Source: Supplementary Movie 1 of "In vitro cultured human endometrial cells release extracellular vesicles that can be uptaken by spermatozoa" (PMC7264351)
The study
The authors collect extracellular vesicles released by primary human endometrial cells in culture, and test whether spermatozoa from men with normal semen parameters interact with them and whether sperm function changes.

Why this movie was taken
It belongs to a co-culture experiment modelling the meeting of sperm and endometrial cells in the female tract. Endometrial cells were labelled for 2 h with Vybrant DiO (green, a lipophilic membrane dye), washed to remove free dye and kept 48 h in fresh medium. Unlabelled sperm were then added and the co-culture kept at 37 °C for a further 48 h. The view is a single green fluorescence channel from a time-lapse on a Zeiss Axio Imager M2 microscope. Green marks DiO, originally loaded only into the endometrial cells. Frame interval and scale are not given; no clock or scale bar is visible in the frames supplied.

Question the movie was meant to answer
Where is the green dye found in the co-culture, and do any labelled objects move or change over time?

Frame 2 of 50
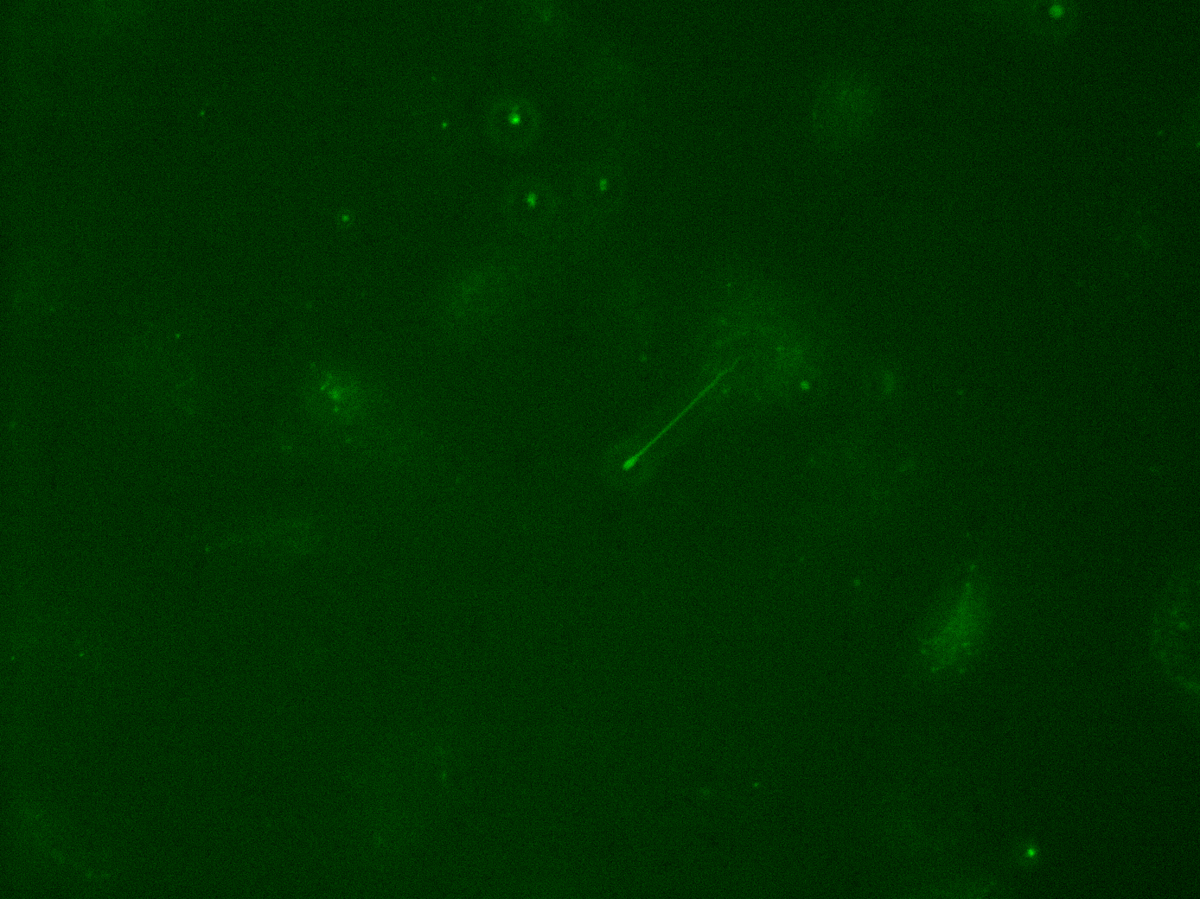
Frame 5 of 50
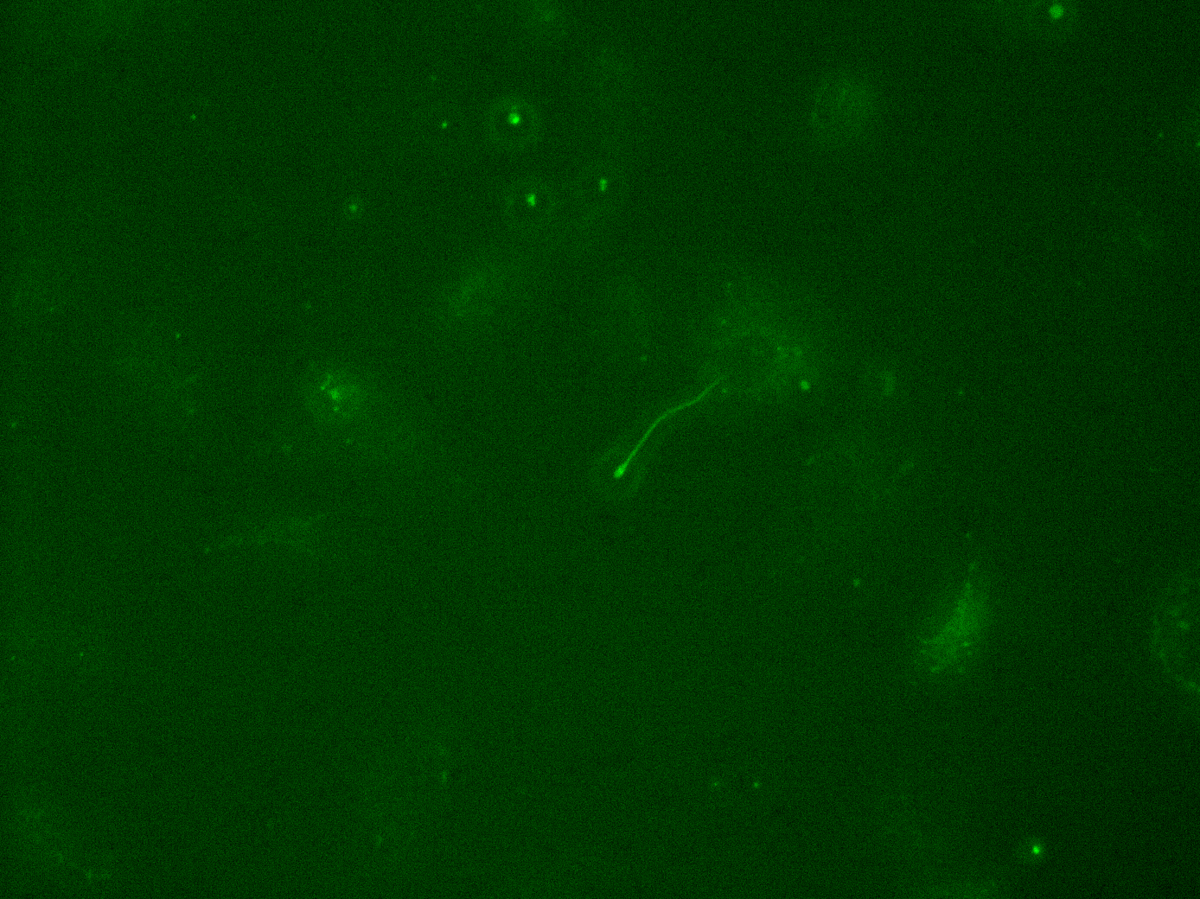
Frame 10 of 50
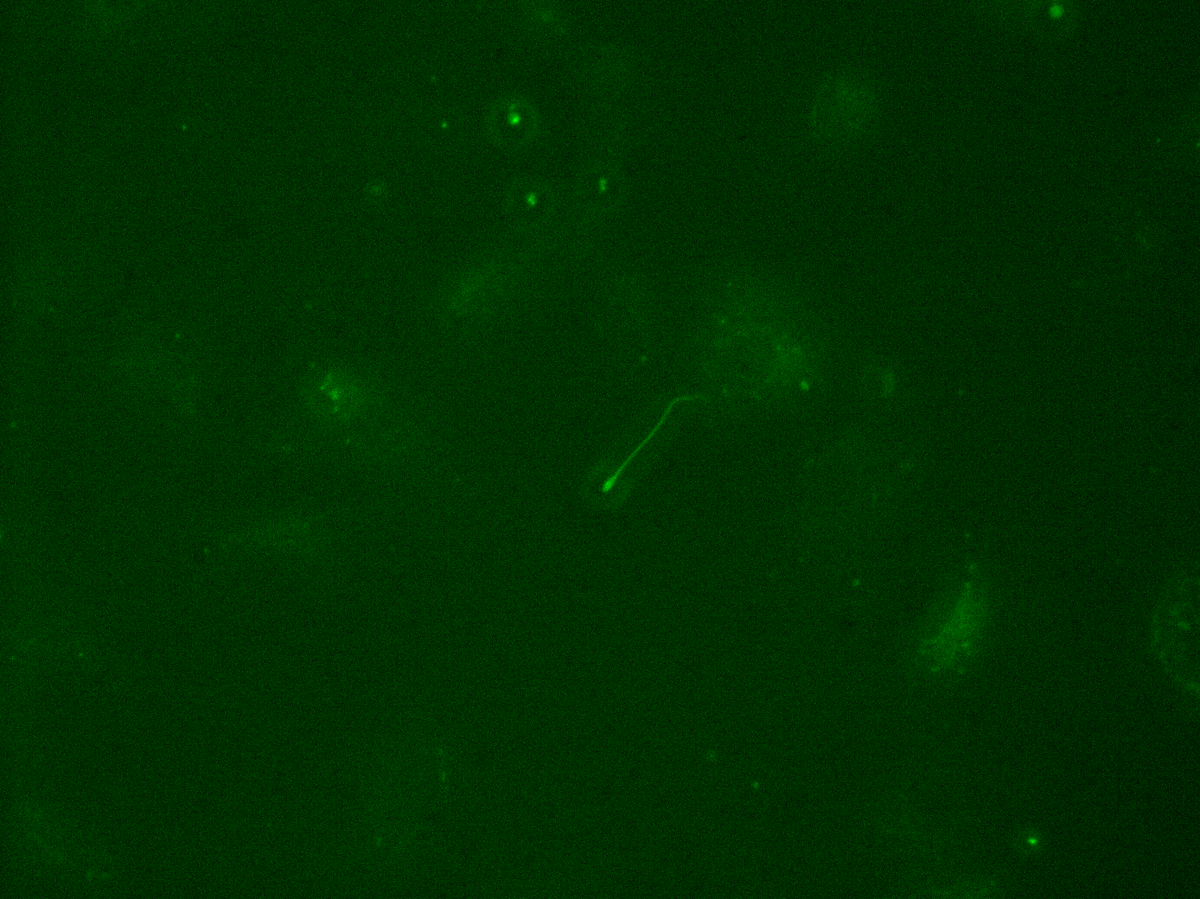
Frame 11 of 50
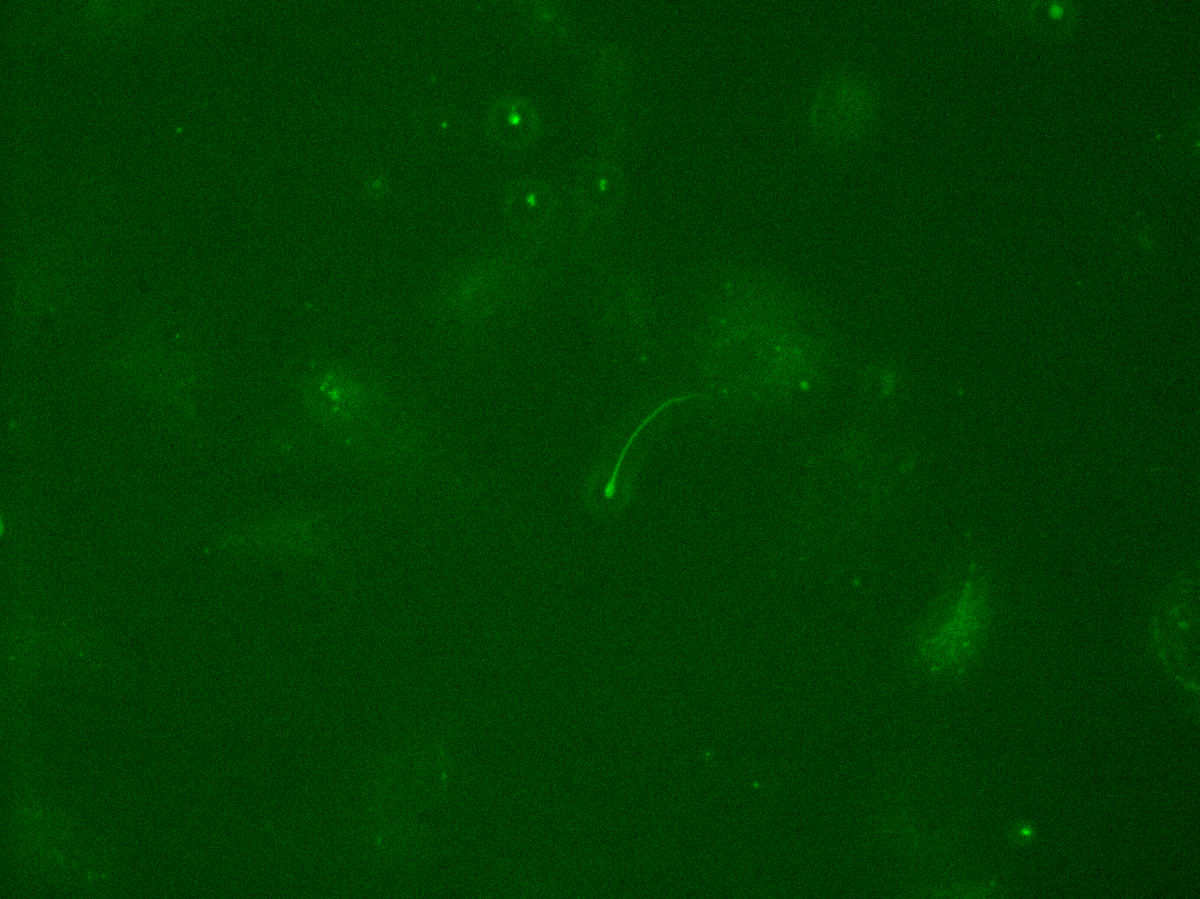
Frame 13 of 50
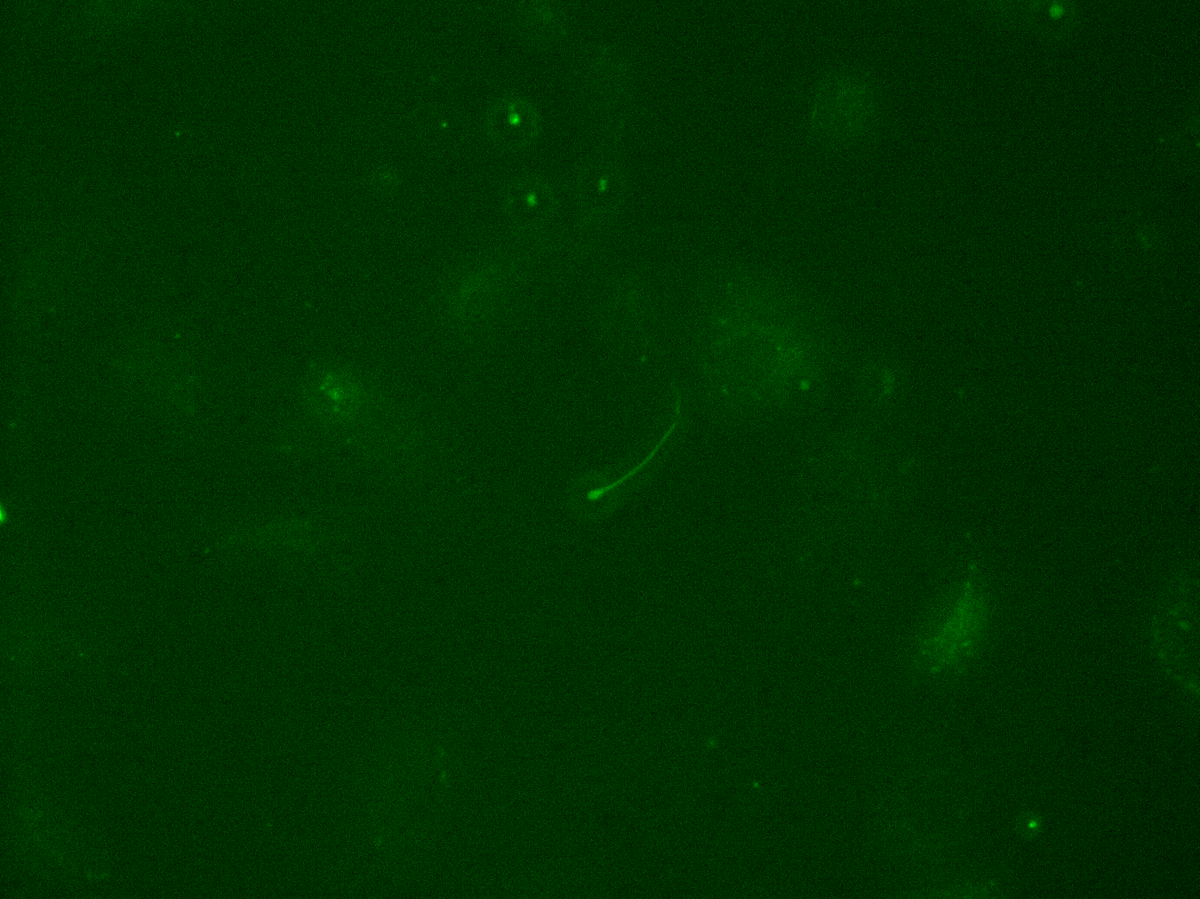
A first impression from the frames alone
The recipient sperm looks at least as bright as the donor cells, with label along its whole length. Seen: the head is clearly brighter than the broad hazy endometrial cells, and the thin flagellum is about as bright as them or brighter. The sperm is labelled from the first frame supplied. Known: DiO carried on shed vesicles is a small share of the donor's dye, and it is diluted when it spreads into a recipient membrane; lipophilic dyes can also reach cells without vesicles. Inference: a recipient that matches or outshines its donors is not what sparse vesicle transfer predicts. It fits long uptake of many vesicles, direct membrane contact, residual dye partitioning, or donors that have lost or concentrated most of their dye. Caveats: the endometrial cells are partly out of focus, which lowers their apparent brightness, and autofluorescence is not excluded.

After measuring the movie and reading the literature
Imaged sperm outshines the dyed cells around it
The one clearly green beating sperm in this movie is brighter, point for point, than all 13 nearby endometrial cells measured and holds more total dye signal than 7 of them, but neither the movie nor its second example can show how the dye reached it.

The movie shows one beating human sperm among endometrial cells stained green about four days earlier. The first reader noticed that the recipient looks at least as bright as its donors. That is right for this sperm. Its head exceeds the brightest point of 13 of 13 donor-like cells in all 49 usable frames. Its tail exceeds the mean of 13 of 13 and the upper granular level of 11 of 13, but never that of the two brightest. Label is continuous along the tail, without a brighter midpiece. The sperm-to-donor ratio stays steady, so loading happened before filming.

Peak brightness favours a compact cell, so I summed signal per cell. The sperm holds 0.23-0.55 of the signal of six donors, but 1.1-3 times that of seven dimmer ones. Dim-cell outlines are approximate. My earlier statement that it holds less than every donor is withdrawn. Geometry and focus alone therefore do not explain the result.

Several measurements limit it. A stationary spot is brighter than the head in 48 of 49 frames, and a free body without a visible tail is brighter in 23 of 25 and carries nearly as much total signal as the sperm. In the second movie the head is bright but the tail is faint, and the whole sperm totals only 0.14 of a neighbouring clump.

The paper reports 7% positive sperm. Its plots, read by eye, place donors near 10^6 units and the co-culture positive gate near 5x10^3. If settings match, which is an assumption, the imaged sperm is an outlier or its neighbours have lost dye. Donors look brighter in Figure 4D than in 4H, but scaling is unknown. I give this combined reading 0.55.

The route is untested. Purified labelled vesicles produce a small bright sperm cluster, reduced at 4 C and by filipin, and human sperm can receive vesicle protein along the flagellum. Brightness is therefore not evidence against vesicles. Nor does it show vesicle uptake: lipophilic dye travels on proteins and lipoproteins, other dyes leave washed donors without their supposed carrier, the medium contains serum, and free bright bodies are present. The black two-minute-label control argues against wash carry-over, but not against later release or contact. Conditioned medium with and without vesicles, a transwell, and a protein vesicle marker would be needed.

The observation is real for one sperm. Figure 4H shows a similar case without the comparison. It is a new example of a known limitation.

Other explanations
Routes, none tested in the movies (these can combine with each other and with the explanation above):
1. Uptake of many vesicles, then spread of DiO (authors): 0.38. For: purified labelled EVs make 9.64% (pEC) and 11.45% (semen) of sperm positive in the plots shown, with a bright cluster, lowered at 4 C and by filipin. Against: Fig 3E/G label is patchy, unlike this continuous label, although 48 h could even it out; dye particles in the EV preparation could also make a bright cluster.
2. Non-vesicular dye (residual, aggregates, protein or lipoprotein carriers): 0.35. For: medium has 10% EV-depleted serum; a free bright body carries nearly a sperm's signal; documented elsewhere. Against: the 2-min-label control looks black and most sperm are unlabelled. That control does not test later release from fully loaded cells.
3. Contact with donor membrane or a donor fragment: 0.2. For: 48 h together, few strongly loaded sperm. Against: no transfer event seen in 2 of 2 movies.
4. Autofluorescence: 0.05. Against: unlabelled control looks black, no midpiece block; matched exposure not stated.
5. Donor defocus as the main cause: 0.05. Against: granule widths and totals above 7/13 donors.

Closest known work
Nearest: PMC5699187 (opened in passages): lipophilic dye reaches cells without vesicles, through proteins and lipoproteins, and dye-only PBS controls can miss it. Same caveat; not sperm and not prelabelled donors in co-culture. Left as new: only a donor-versus-sperm brightness measurement, for one sperm and 13 cells.
PMC7264351 (opened): source; shows the bright sperm, does not make the comparison.
PMC13030966 (opened in passages): MitoTracker passes from loaded astrocytes and conditioned medium to neurons without the labelled organelle. Same design logic; different dye and cells.
PMC11466262 (opened in passages): human sperm receive seminal-EV protein mainly on the flagellum, sometimes over the whole cell, in about 20% of cells. So whole-length label does not exclude vesicles. Protein label, purified EVs.
PMC6603010 (opened in passages): cat oviductal EVs on acrosome and midpiece; more restricted pattern.
PMC11056104 (opened in passages): uterine-fluid EVs and human sperm function; no such comparison in passages read.
PMC7768372 (abstract opening only): lipophilic dyes may diffuse to other membranes.

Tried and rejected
- 'Sperm total is below every donor': withdrawn. True for 6/13, false for 7/13.
- Brightness as proof against vesicles: rejected; purified labelled vesicles also give bright sperm clusters.
- Sperm as the brightest object: rejected; two free or stationary bodies beat its head.
- Saturation, bleaching or loading during filming: few ceiling pixels, stable ratio.
- Defocus as the whole cause and midpiece autofluorescence: not supported.
- Left-body track in a check failed; redone in a check.
- A check totals used a median background; replaced by checks.
- Several dye-artefact papers found by search were not opened.

